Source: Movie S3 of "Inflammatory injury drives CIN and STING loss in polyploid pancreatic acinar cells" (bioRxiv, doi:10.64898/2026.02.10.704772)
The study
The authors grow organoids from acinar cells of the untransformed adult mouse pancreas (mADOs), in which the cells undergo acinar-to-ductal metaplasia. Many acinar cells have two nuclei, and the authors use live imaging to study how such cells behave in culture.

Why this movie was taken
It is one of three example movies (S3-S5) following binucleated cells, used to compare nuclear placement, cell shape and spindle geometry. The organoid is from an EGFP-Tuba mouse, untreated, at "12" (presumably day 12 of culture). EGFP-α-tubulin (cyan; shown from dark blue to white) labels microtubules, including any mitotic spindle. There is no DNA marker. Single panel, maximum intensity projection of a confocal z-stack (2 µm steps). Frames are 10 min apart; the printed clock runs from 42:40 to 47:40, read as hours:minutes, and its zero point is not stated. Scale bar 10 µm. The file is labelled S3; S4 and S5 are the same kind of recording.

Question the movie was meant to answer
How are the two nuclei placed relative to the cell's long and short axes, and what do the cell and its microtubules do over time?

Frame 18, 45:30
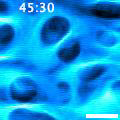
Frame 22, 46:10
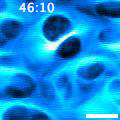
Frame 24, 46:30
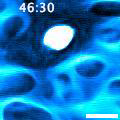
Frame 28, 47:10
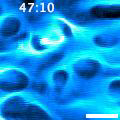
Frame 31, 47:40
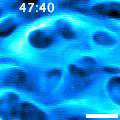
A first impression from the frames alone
One spindle pole seems dominant from prophase to telophase. Seen: at 46:10 the band ends in a large bright patch with a surrounding cloud at only one end. At 46:20 that end is broad and forked. At 47:00 the halo outside the saturated spindle is strongest on the same side. At 47:20 the tubulin cap there is much larger than the opposite cap, and it persists at 47:30 after the other is gone. The notes treat these as separate facts; read together they suggest a pole asymmetry kept through the whole division. Inference: the probable extra centrosomes of this binucleated cell were split unevenly (for example clustered at one pole), so one pole nucleates more microtubules. This would hand the two sides unequal centrosome numbers. Depth and saturation could exaggerate it, and the pole cannot be tracked directly at 46:30-46:50.

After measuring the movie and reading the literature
Spindle ends uneven early and late, not throughout
In one dividing two-nucleus pancreas cell, one end has more microtubule signal as division starts and again as it finishes, but the two ends measure about equal in between, so this movie neither shows one end staying dominant nor tells us how many centrosomes each end has.

When a cell with two nuclei enters mitosis it usually carries extra centrosomes. If it divides in two, these can be shared 2:2 or 3:1. The first reader proposed that Movie S3 shows an uneven share, because one spindle end looks dominant from entry to exit. What that claim most needs cannot be tested here: there is no centrosome marker, no z-stack and no diploid control.

The separate sightings are mostly real, in this one cell. At 46:10 and 46:20 the lower-left end of the internuclear microtubule band carries more signal, wherever the dividing line is drawn (index +0.40 to +0.67, then +0.14 to +0.55). At 47:20 and 47:30 the lower-left telophase cap is larger under every box tried (+0.29 to +0.43, then +0.40 to +0.86). At 47:20 both caps reach nearly the same maximum, so the difference is mainly one of extent.

Continuity is not shown. The lower-left end leads in 5 of 9 frames from 46:10 to 47:30. The fifth, at 46:30, favours the first reader: its polar halo exceeds control directions. 46:40 is ambiguous. At 46:50 and 47:00 the halo is within controls, and at 47:10 the caps are near parity, with the brightest pixels on the other side. The spindle is clipped to white until 47:00, so a hidden metaphase difference remains possible. I cannot say the ends were even before 46:00; that measurement changes sign with line placement.

My best guess is two separate asymmetries on one side: unsorted poles at entry, then unequal microtubule regrowth in telophase. The mitotic cell has about 1.2 times more projected area on the lower-left side, which points the right way but is too small to explain the caps alone. Depth or tilt probably adds. This explanation is inferred; my attempt to test it in Movie S4 failed.

Neither of two sister movies showed a pole dominant throughout. S4 had a passing difference between spindle tips and S5, a multipolar division, had unequal caps, so transient inequality is not special to S3.

The paper uses S3 for nuclear orientation and draws equal poles. Its Discussion describes one-versus-three clustering in cultured polyploid lines and doubts such adaptation in pancreas development and homeostasis. Centrin counts in binucleate human lines had already shown this mechanism (PMC7250578). What would be left as new is one possible acinar example, uncounted. Counting centrioles per pole in dividing mADO cells would decide it.

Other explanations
(a) Uneven (3:1) centrosome clustering, with a stronger LL pole: about 20%. For: binucleated acinar cells have extra centrosomes; 3:1 clustering is frequent in bipolar divisions of newly tetraploid cultured cells; LL leads in 5 of 9 frames including 46:30; forked LL end. Against: not leading in 3 of 9 frames, brightest anaphase pixels on UR; no centrosome count. Forking alone is not specific: S4 has three foci at entry, and its caption says it then divides in two.
(b) Projection, tilt and display saturation as the main cause: about 25%. For: 2 um steps, 20x NA 0.75 air lens; clipped spindle; UR daughter nucleus smaller in projection at 47:30 (179 vs 260 px). Against: at 47:20 both caps reach almost the same maximum (764 vs 756) yet differ in extent at every threshold.
(c) Centrosome age: about 10%. Against: effect in diploid human cells is mild, mean spindle asymmetry 1.4%. No age marker here.

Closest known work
PMC7250578 (opened; Baudoin 2020 eLife, cited by the source paper) is the nearest. Same: binucleate tetraploid cells that divide in two may cluster centrosomes 2:2 or 3:1, giving daughters unequal numbers; centrin was counted. Differs: human DLD-1 and RPE-1 p53-/- lines after blocked cytokinesis, not primary acinar organoids; the passages read do not report polar tubulin size. Left as new here: only one uncounted, possible example in an acinar cell. 
PMC11252449 (opened): centrosome age causes mild spindle asymmetry and higher nucleation at the old centrosome; human diploid lines. 
Not opened, seen in search only: PMC10413984, PMC7272426, PMC11287020.

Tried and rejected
Withdrawn after re-test: 'band ends even at 45:50' (changes sign with dividing line). Corrected: non-polar control spread for the halo, now computed from axes 60-120 deg away; 46:30 does exceed it. Hand-placed end discs put the UR disc beyond the bright arm at 46:20. PCA of the band failed at 46:10-46:20, where the largest bright component was only the LL patch. S4 cytoplasm split leaked to the frame edge; unusable. Daughter nuclei merged in the segmentation at 47:40. Spindle shape at 46:30-47:00 not compared because it is clipped.

